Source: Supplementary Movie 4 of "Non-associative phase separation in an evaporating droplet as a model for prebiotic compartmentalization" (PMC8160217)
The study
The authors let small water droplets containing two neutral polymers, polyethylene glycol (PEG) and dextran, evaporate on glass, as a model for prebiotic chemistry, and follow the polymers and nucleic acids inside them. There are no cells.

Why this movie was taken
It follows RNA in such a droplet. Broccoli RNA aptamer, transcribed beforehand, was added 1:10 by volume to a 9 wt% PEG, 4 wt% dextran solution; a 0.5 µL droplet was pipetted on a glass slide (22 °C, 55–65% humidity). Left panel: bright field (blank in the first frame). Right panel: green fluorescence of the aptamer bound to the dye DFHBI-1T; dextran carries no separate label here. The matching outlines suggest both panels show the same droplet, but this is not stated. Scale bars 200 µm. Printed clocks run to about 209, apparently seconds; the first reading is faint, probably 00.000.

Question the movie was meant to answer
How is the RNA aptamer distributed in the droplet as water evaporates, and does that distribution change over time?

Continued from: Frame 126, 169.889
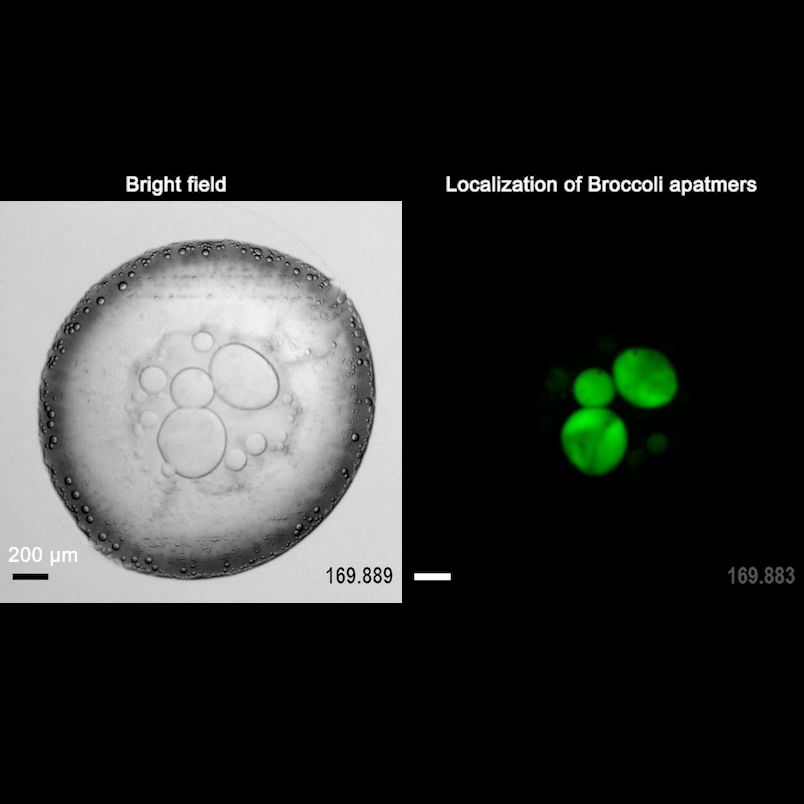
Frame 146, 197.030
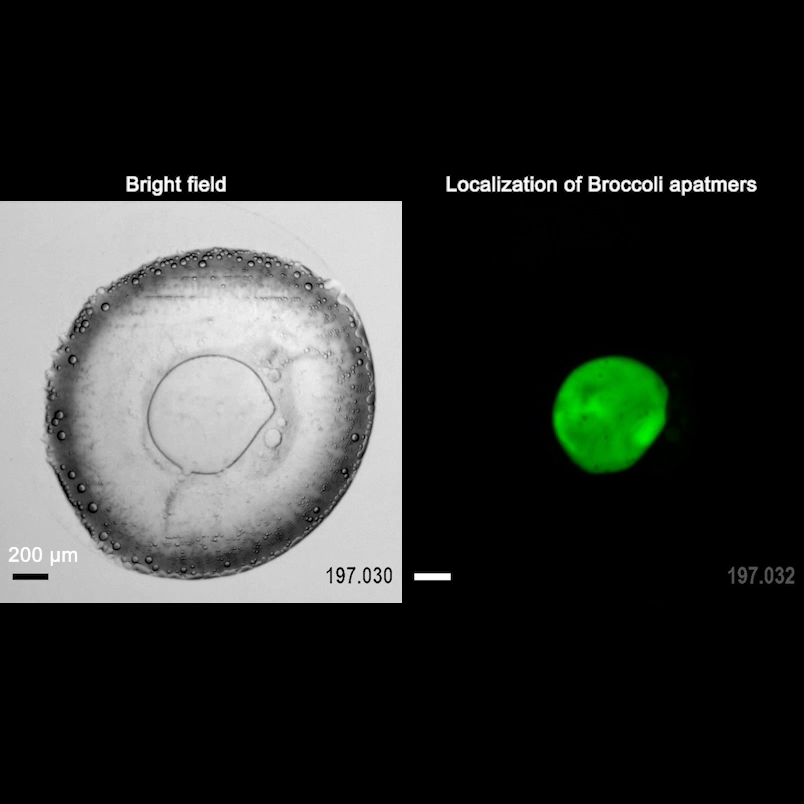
Fusion has gathered nearly all the visible aptamer into one central compartment, answering the movie's question: initially dispersed RNA ends up in a single pool. The two upper bodies merge by 174 s, the bottom one joins by 179 s, and dim neighbours follow. Their RNA-poorer liquid is briefly visible as a dark corner at 179 s. The outline is nearly round by 193 s, slower than in earlier mergers, as expected for a larger body. At 197 s it is pointed on one side, probably from another fusion there.

The pool, over 600 µm across, fits added areas better than added volumes, strengthening the case that it is a flattened layer. A narrow bright band left inside after merging fades into patches, so RNA mixing continues, though uneven thickness could contribute. Small dark spots inside may be trapped PEG-rich droplets or debris.

The drop shrinks another 2–3%, its edge retreating mainly at the left and top. Rim bodies still show no aptamer signal.

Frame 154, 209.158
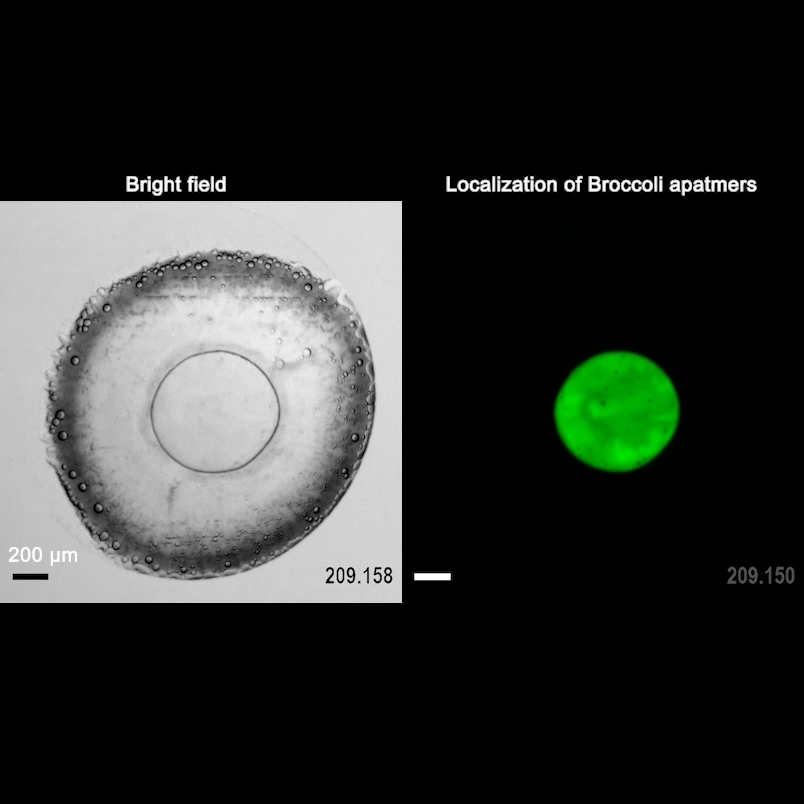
The central RNA pool takes in its last close neighbours and settles into a nearly circular compartment at the middle of the drop, about 0.7 mm across. Weakly fluorescent droplets on its right side join in turn between about 199 and 207 s. Each leaves a bulge or corner that relaxes within seconds, which supports fusion as the cause of the earlier point and shows that the pool is still liquid.

Inside, the bright patch at the lower right spreads and shifts along the edge, but uneven signal remains at 209 s, so RNA mixing still lags behind rounding. Sustained fluorescence means that much of the aptamer remains folded and dye-bound.

The drop shrinks only about 1%. A few small droplets remain outside, and the rim bodies still lack visible aptamer signal. Drying has thus taken the RNA from dispersed, to a rim ring, to one pool, probably dextran-rich, without a membrane. Brightness alone cannot give its concentration, because thickness and bleaching also matter.

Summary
As water leaves, PEG and dextran concentrate until they separate into two watery phases, and one, probably dextran-rich, takes up the folded, dye-bound RNA. At the start the aptamer is dispersed through a clear drop. Demixing begins near the rim, probably because the thin edge dries first: a faint RNA line at about 3 s becomes a ring of spots by 9 s and distinct droplets by 13 s. Outside this ring the liquid loses its aptamer signal, and this RNA-depleted, probably PEG-rich margin widens from about 0.1 mm at 13 s to 0.35 mm at 88 s, while the clear interior keeps a fading signal. The droplets grow and move inward, and their ring narrows from about 1.95 mm at 17 s to 1.45 mm at 63 s and, at its leading edge, 0.7 mm at 116 s. The drop's edge stays pinned until about 57 s and then retreats far less, so flow, perhaps driven by surface tension, probably carries the droplets. Fusion, clear from about 24 s, leaves roughly eight conspicuous RNA compartments at 143 s, three at 170 s and one main pool by 197 s. At 209 s this pool is nearly round, about 0.7 mm across and still unevenly mixed.

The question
The aptamer's distribution changes completely: from dispersed (0 s), to a beaded ring near the rim (9–13 s), to an inward-moving ring of droplets (36–116 s), to one central pool (197–209 s). The movie answers clearly where the visible, dye-bound RNA goes and that this changes with time. From about 36 s, droplets clearly match one-for-one between panels, placing the RNA inside demixed droplets. It answers only partly how strongly RNA concentrates there, because thickness and bleaching also affect brightness, and unfolded or dye-free RNA is invisible. Droplets brighten while the interior dims up to 63 s, so falling exposure alone is not the explanation. That the host phase is dextran-rich is an inference here, since dextran is unlabelled; it is supported by the paper's DNA movie, where labelled dextran and DNA follow the same ring-to-pool path, and by RNA's known preference for the dextran-rich phase (PMC4141154). That evaporation drives the sequence is also inferred: no non-drying control is shown.

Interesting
1. Rim bodies never show visible aptamer signal, although droplets farther in do. In the paper's DNA movie, similar rim bodies carry both labelled dextran and DNA, so here they are probably dextran-rich droplets lacking visible aptamer. They may be RNA-poor because they formed in depleted liquid, hold unfolded or dye-free RNA, or be too faint for the display, which cuts weak signal to black. I am sure of the missing signal, not its cause. Repeating this movie with labelled dextran and covalently labelled RNA would separate these.

2. Droplets appear to differ in RNA content: a fused body dulls after absorbing a dim neighbour (125–134 s), and dim neighbours leave dark corners as they fuse (166, 179 s). Dim droplets trail the ring, where the surrounding liquid has no detectable RNA, so place and time of formation may set content. Short RNAs are known to exchange between dextran droplets within seconds (PMC4141154), so differences lasting tens of seconds are notable; larger droplets and RNA-depleted surroundings may slow equalisation. Moderately sure. Volume imaging with covalently labelled RNA would test it.

3. Fused droplets can round up before their RNA evens out (112–116, 143 s), and one touching pair waits over 15 s to fuse. Viscous contents and slowly draining films could briefly preserve RNA differences. Fairly sure of the lag, less of its cause. Bleach-recovery measurements, and fusing droplets loaded with two RNA colours at different polymer concentrations, would test it.

